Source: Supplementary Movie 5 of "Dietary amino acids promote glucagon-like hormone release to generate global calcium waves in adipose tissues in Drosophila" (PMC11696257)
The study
The authors film calcium activity in the fat body (the fly tissue equivalent to liver and adipose tissue) of Drosophila, in living animals and in culture. They ask what triggers this activity, including the peptide hormone AKH, and how it is organised between cells.

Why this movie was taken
It tests the role of gap junctions. Fat bodies were dissected from third-instar larvae and cultured. Left: control (label Luc-i, presumably luciferase RNAi). Right: RNAi knockdown of Inx2, a gap junction protein (Inx2-i). The fat-body driver Lpp expresses the calcium sensor GCaMP5G (caption: GCaMP5G-T2A-mRuby3). Colour codes GCaMP intensity, from dark blue (low) to yellow (high). Top row: recorded signal. Bottom row: same fields with the constant background subtracted and thin lines marking detected tissue edges. The printed clock runs from 00:00 to 16:35 (min:s), about 5 s per frame. The scale bar is probably 200 µm, as in the matching figure. AKH was probably in the medium, but the caption does not say so.

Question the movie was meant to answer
How does calcium activity in isolated fat body compare, in space and time, between control and Inx2-knockdown tissue?

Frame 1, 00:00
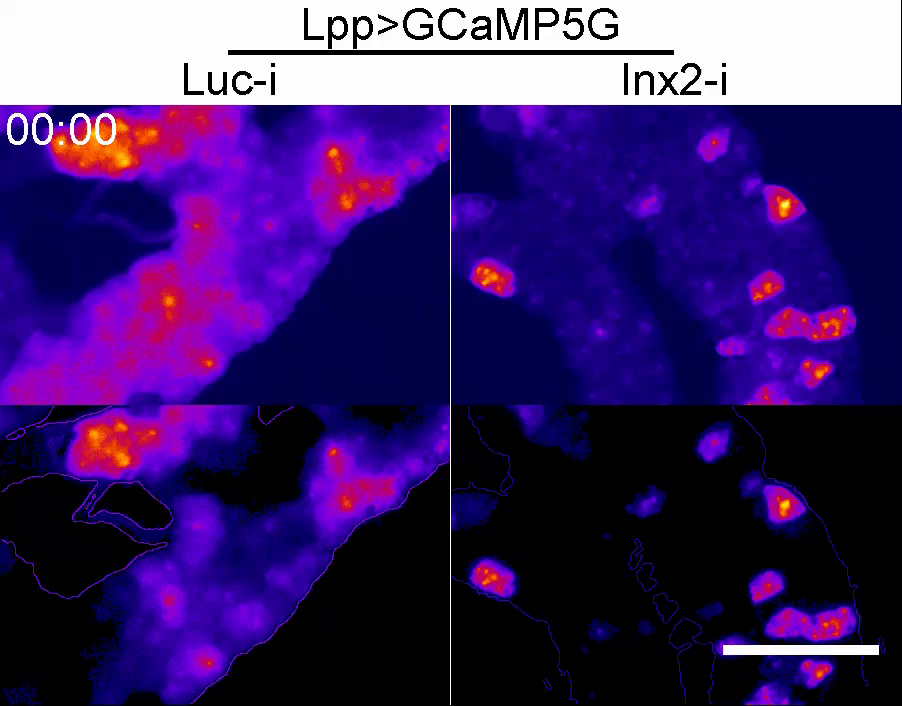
The larval fat body is a sheet of large cells that store fat and glycogen and release fuel when hormones call for it. AKH, the fly's glucagon-like peptide, acts on a G-protein-coupled receptor on these cells. From other work, such receptors can raise cytosolic calcium by IP3-driven release from the ER, sustained by entry from outside. Innexins such as Inx2 form gap junctions that could pass IP3 or calcium between neighbours, so the experiment asks whether cells still become active, and still act together, when that route is reduced.

At the start, both tissues already contain active cells, but organised differently. In the control, calcium is raised over multicellular patches that fade gradually into neighbouring tissue, most strongly in one lobe and near the tissue edge, as expected if cells share a signal. In the Inx2-knockdown tissue, GCaMP is high in scattered single cells, with one apparent adjoining pair, and falls sharply at their borders to quiet neighbours. Losing Inx2 therefore does not abolish calcium elevation, but seems to confine it. The mottling inside active cells probably reflects cytoplasm squeezed between lipid droplets. One frame cannot show whether the control patches are travelling waves or stationary, nor how long single cells stay active.

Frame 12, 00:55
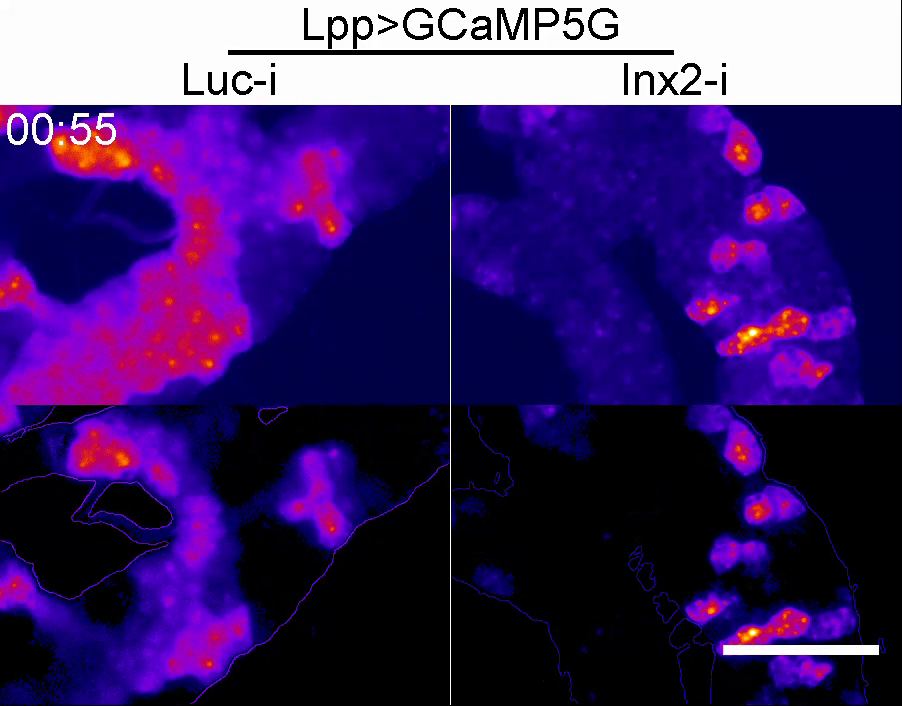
In the control, the active state moves through the sheet rather than staying with fixed cells. The patch near the tissue edge loses calcium on its outer side while cells on its inner side rise, shifting roughly a cell's width or two in 55 s. The tissue behind it goes quiet, and the large lobe gains a brighter, sharper front as the cells ahead of it fall. That slow pace, around 1 µm/s, would suit a relay in which each cell regenerates its own release before the next one fires, probably from IP3-sensitive stores.

Knockdown cells still complete whole transients: one isolated cell fades to near baseline over about 50 s, with no neighbour following. Elsewhere, though, cells beside active ones switch on in turn, including one that joins the bright pair and then outshines it. My earlier reading of confinement to single cells was therefore too strict. Residual Inx2, other innexins or a secreted signal could carry these short steps.

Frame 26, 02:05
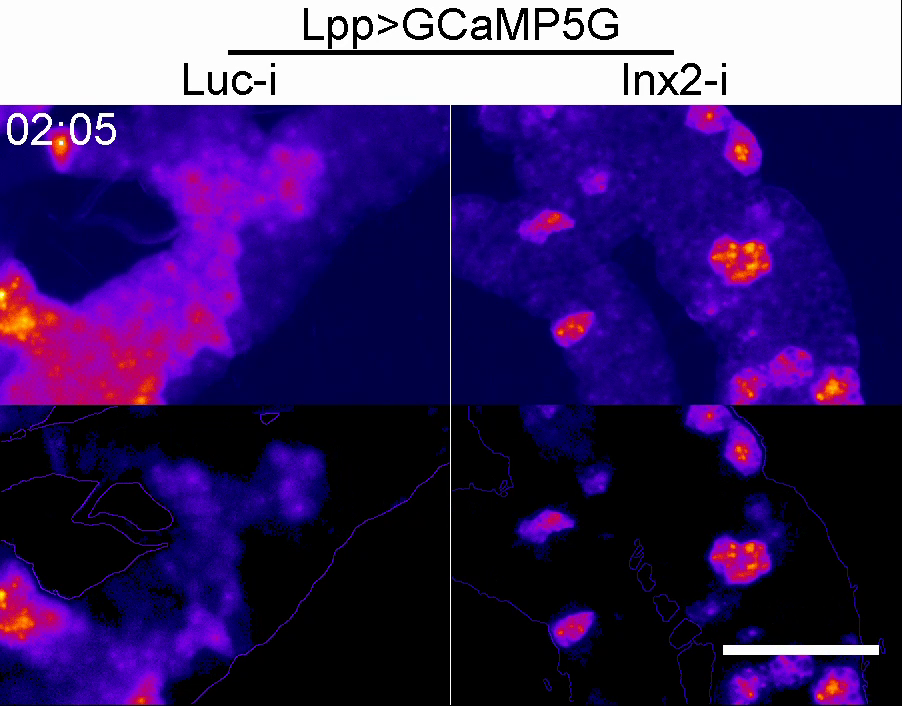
Control cells keep handing activity on while the cells behind them recover. Along the arm beside the gap, calcium falls in sequence from the far end toward the bend, the trailing edge advancing roughly 1 to 2 µm/s. The patch near the tissue edge dims at its outer tip and shifts inward, while another group beside the gap strengthens and widens. Much of the large lobe's signal disappears on background subtraction, so it is probably steady elevation beneath the moving activity.

Knockdown cells instead fire as separate units. In a previously quiet lobe, three well-separated cells switch on one after another, within about 50 s, without visibly recruiting the tissue between them. That argues against contact relay as their trigger and suggests each cell can start its own release, probably through hormone-driven IP3. Meanwhile the bright neighbours in the other lobe fade, yet another cell there climbs and stays high for over half a minute. Timing thus differs widely between cells, as expected if coupling normally synchronises them.

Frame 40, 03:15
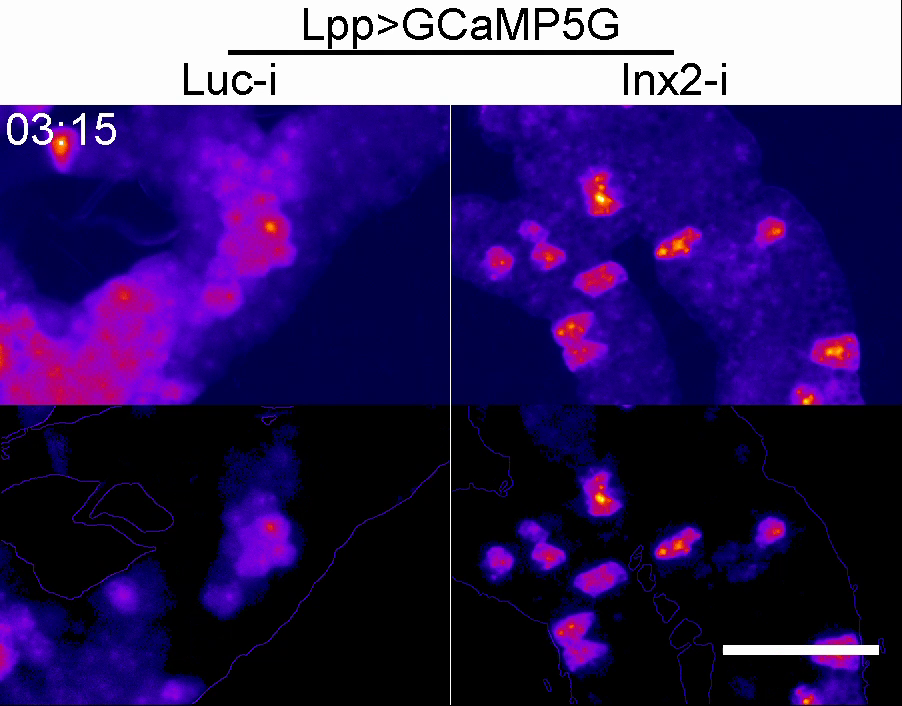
Control cells mostly recover, and one group carries activity on. The area with calcium above background more than halves, to its lowest around 03:00, as the opposite lobe and the tissue linking it to the bend go quiet. Amid this lull the outermost patch beyond the bend fades while cells next to it, toward the large lobe, rise to a bright, compact cluster, a shift of roughly 1 µm/s if the scale bar is 200 µm. The cluster is weak for about 45 s, then brightens across several adjoining cells nearly together, as expected if coupled cells pool a messenger such as IP3 until release regenerates. So a small group seems enough to keep the sheet active while most cells rest.

Knockdown activity now looks less independent than I said at 02:05: cells next to earlier responders repeatedly switch on, some as those fade. The large bright unit, probably more than one cell, declines while cells flanking it rise, and the quieter lobe gains several similar followers. Each step still recruits only one or two cells, often after tens of seconds, with sharp borders. Residual coupling or a secreted signal could explain this, though chance is possible with so many cells firing.

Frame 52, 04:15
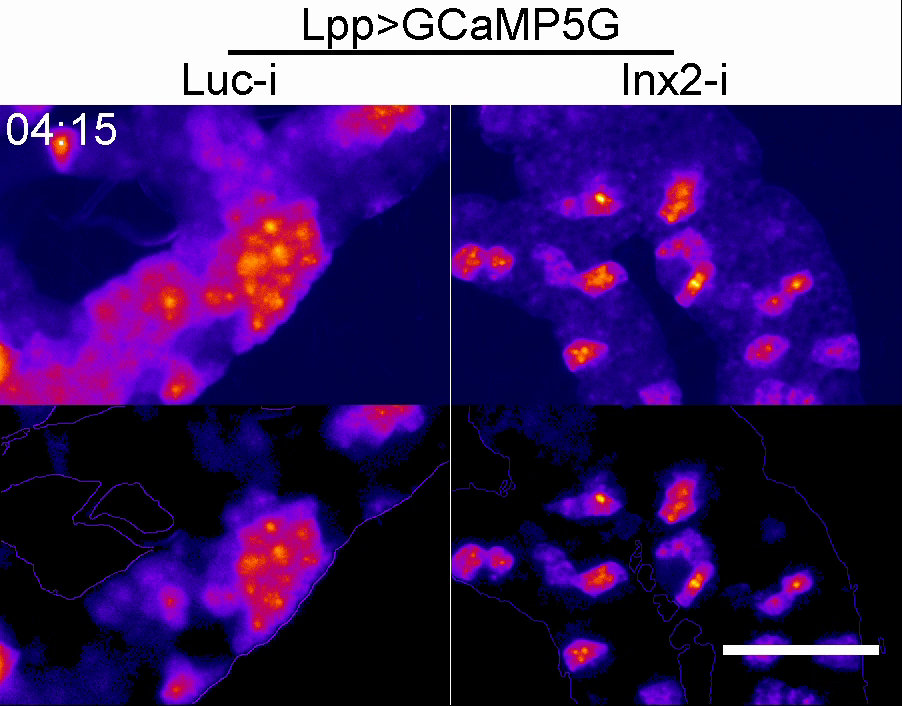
Coupled control cells now recruit neighbours faster than earlier responders recover, so the active group widens instead of moving on. The cluster near the bend stays high at its core while calcium spreads outward to the tissue edge, roughly 1 µm/s again. One edge cell rises slightly ahead, across dimmer tissue, before the front absorbs it; probably hormone had already primed it close to threshold. Activity near the lobe also strengthens, nearly rejoining the two zones that had split. Separate groups in the far arm and at the lower tissue edge climb with quiet tissue between, so they either started independently or entered from outside the field.

Inx2-knockdown cells again recruit only a neighbour or two. In the right-hand lobe beside the cleft, two cells flanking an already active one begin rising within about 20 s. Residual local signalling could do this, but with so many cells firing one near-coincidence cannot rule out chance. Their rise takes tens of seconds, and several cells stay high throughout, so reduced coupling seems to limit how many cells join, not how long each responds.

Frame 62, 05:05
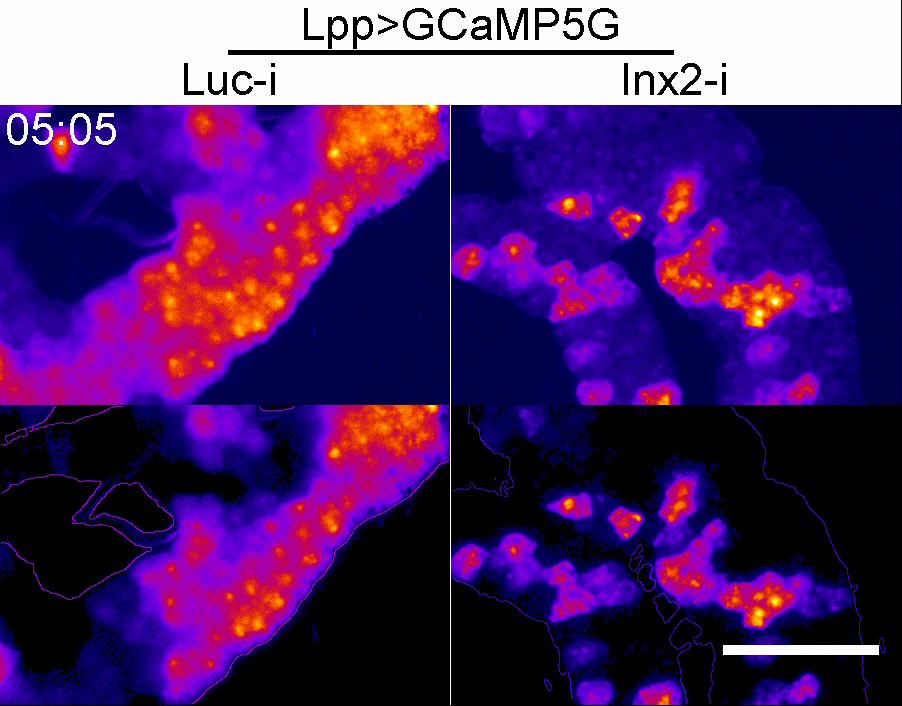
Control cells now join two active zones into one band. The far-arm group and the cluster near the bend spread toward each other along the tissue edge, and the cells between them, still mostly quiet at 04:40, become active by 04:50 to 04:55. Roughly 50 µm fills in about 10 to 15 s, faster than the earlier 1 µm/s, probably because these cells receive messenger from both sides. The meeting fronts do not extinguish each other: most cells stay high, so release or entry outlasts the front's passage. Only the first responders are subsiding, in the part of the bend that lit up around 03:15 to 04:00 and in the large lobe, so recovery follows the order of firing.

Inx2-knockdown cells form larger active groups than at 04:15. In the right lobe, a quiet cell between active ones fires within 10 s, and two groups each grow to several cells, nearly forming a chain across the lobe. In the other lobe, neighbours rise as an earlier responder fades, while an isolated cell declines without followers. Local signalling, probably through residual coupling, may persist, but it is patchy, with quiet cells beside active ones, and neighbours that merely happen to be in phase would look the same.

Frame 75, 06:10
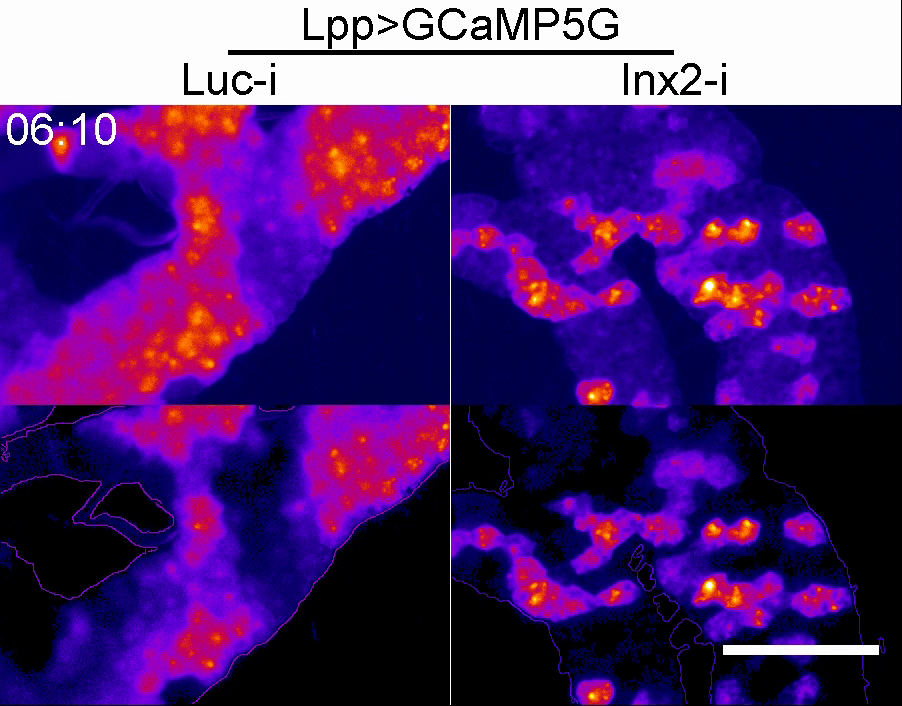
Control cells now recover first where the two active zones had merged. The band along the tissue edge is continuous until about 05:40, then its middle falls over roughly 30 s, leaving the far-arm group and the bend cluster separated by quiet tissue. The meeting fronts at 05:05 therefore only postponed recovery, and the merged activity did not sustain itself there; probably release inactivates or stores run low. Meanwhile cells beside the gap stay active and a group on their far side widens, until by 06:10 a narrow column joins them, so the signal takes a new route around the recovering tissue.

Inx2-knockdown cells now line up in thin, branching chains. Cells between two isolated responders fire by 05:40, then others extend the chain around the head of the cleft by 06:00. Another step takes about 15 s, locally close to control speed, while flanking cells stay silent. If this is relay, reduced coupling limits its breadth more than its pace, perhaps because only some junctions still pass enough messenger; cells cycling independently with similar timing could also form such rows. One cell near the lobe's outer edge fires across quiet tissue, so independent starts persist.

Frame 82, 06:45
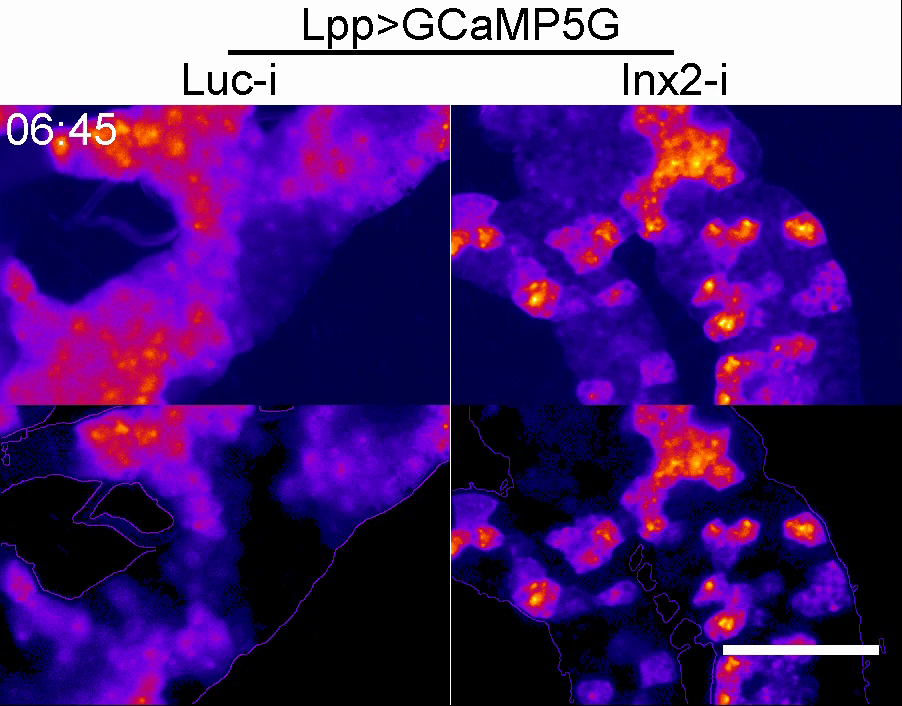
Control cells hand activity outward from the recently active core. Cells in the strand above the gap relay it away from the junction, their front advancing about 50 µm in 35 s and brightening. On the opposite side of the gap, activity also shifts into the lobe and strengthens at its outer end. Behind these fronts the column beside the gap weakens from its lower end, the bend cluster falls and the far-arm group fades broadly. Those cells are probably refractory, with stores or release channels still recovering, which would keep the waves directed outward.

Inx2-knockdown cells show that I overstated the limit on breadth at 06:10. Dim cells where the lobes join rise together by about 06:30, forming a contiguous block that links to the cleft head, so coupling probably persists unevenly, perhaps through incomplete knockdown. Elsewhere the thin chains break up: linking cells recover while some of their neighbours stay high, and new cells fire along the cleft. Connected neighbours therefore still recover at different times.

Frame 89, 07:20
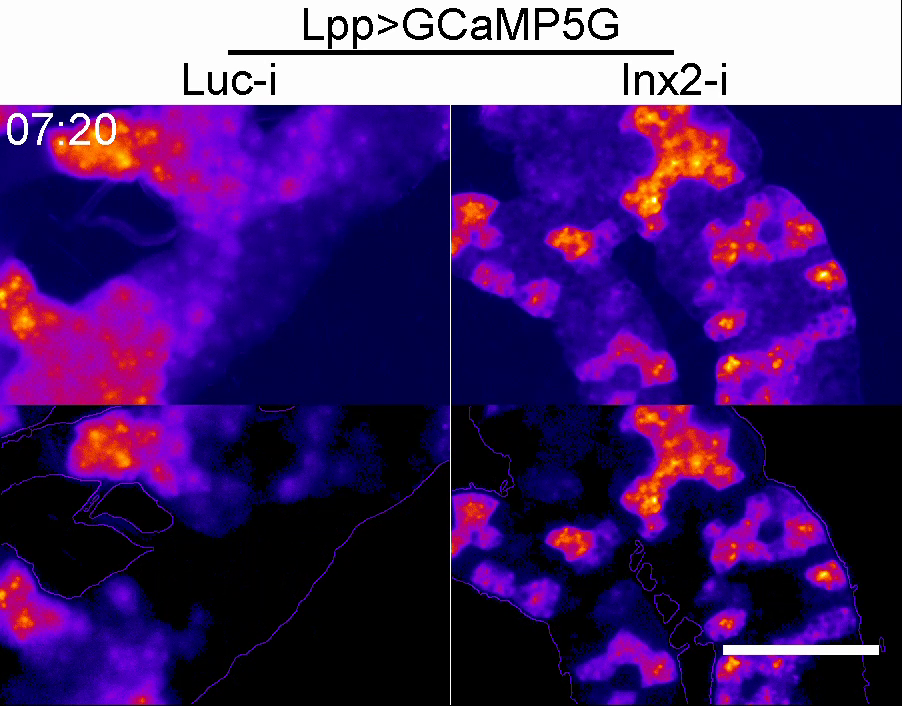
Control cells now split the active zone by recovering along its link. The column beside the gap loses calcium until little signal above background remains by about 07:10. The groups on either side survive: cells in the strand above the gap brighten into a compact cluster with little further advance, and cells at the outer end of the opposite lobe rise while those nearer the bend recover. The far-arm group fades from its outer end inward, leaving a weak remnant nearest the junction. No recovered cells visibly refire despite active neighbours, which supports the refractory state I guessed at 06:45.

Inx2-knockdown cells keep extending chains: one crosses the right lobe to its outer edge, and another bridges two separate responders in the other lobe by about 07:15. In both lobes the active cells curve around quiet ones. Those skipped cells are probably poorly coupled or refractory. The block where the lobes join stays high throughout, so these coupled cells sustain release or entry rather than passing activity on and recovering.

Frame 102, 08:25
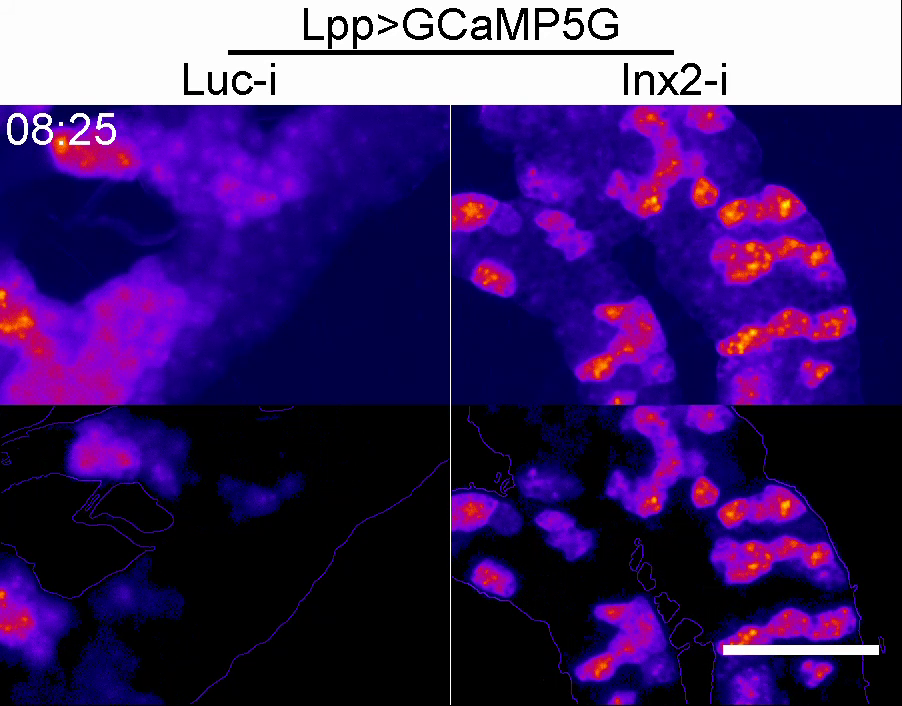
Control cells are now mostly recovering. The clusters in the strand above the gap and in the opposite lobe both lose calcium and neither sends out a strong new front. The far-arm remnant shrinks to a faint patch near the bend. Waves probably die out here because nearby cells are still refractory or the shared messenger has become too dilute.

Inx2-knockdown cells build rows without a wave running along them. In the right lobe, the lowest chain fades by about 07:50 except at the outer edge, where one cell has been rising since 07:20. Some 35 s later cells at the far, cleft end of the row begin to rise, and the cells between follow within about 10 s, so activity does not sweep in from the outer edge. The same row was active in the first minute of the movie, about eight minutes earlier, so these cells probably share a slow cycle of their own. Above it, the ring opens into two bands as its cleft side recovers, and the quiet cell inside stays silent.

I was wrong at 07:20 to contrast the joining block with relaying cells: its outer side now recovers while a neighbour fires from about 08:05, and the upper band grows toward that neighbour.

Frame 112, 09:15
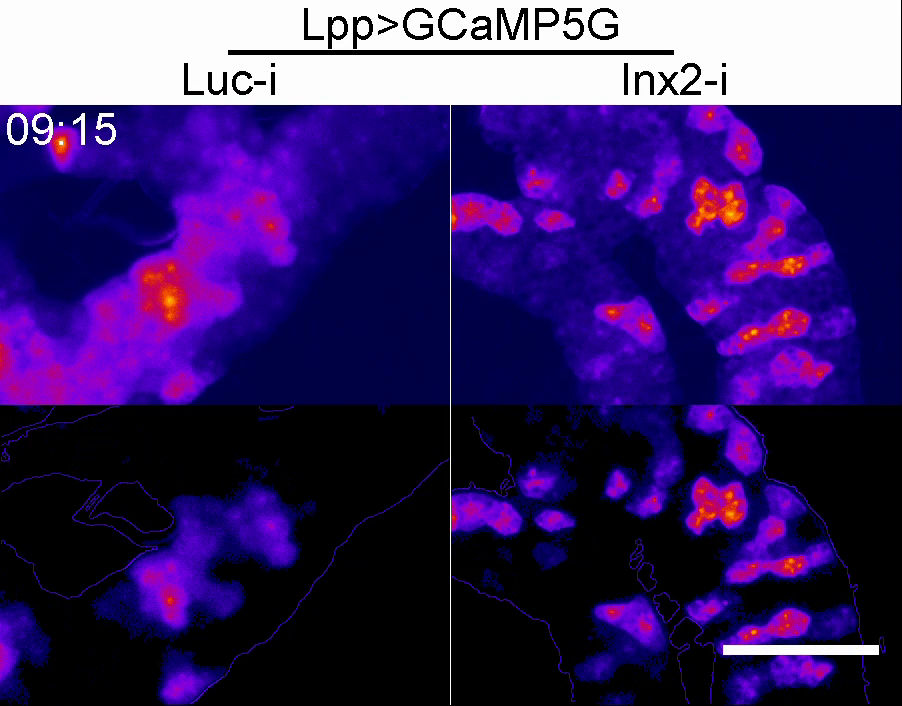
Control cells that had recovered are firing again. The remnants near the bend and in the opposite lobe both regrow. From the lobe, activity climbs beside the gap at roughly 2 µm/s and rejoins the bend group by 09:15. This column went quiet around 07:10, so its cells probably regain excitability in about two minutes, as stores refill or release channels reset. My suggestion at 08:25 that waves were dying out was premature: activity held in those remnants could re-enter recovered tissue. The strand cluster meanwhile fades, and a separate spot at the tissue edge rises from about 09:00, either independently or fed from outside the field.

Inx2-knockdown cells change places locally. The neighbour of the joining block links with the upper band's inner end into a bright cluster, while that band's outer end recovers and tissue between the two upper bands, silent at 08:25, now fires. The joining block fades piecemeal, and the second and third chains shorten or thin. Much of the right lobe's present activity, including the third chain and cells at the outer edge, repeats what the same cells did around 00:55. Each knockdown cell therefore seems to refire after about eight minutes, without the broad, connected front seen in control.

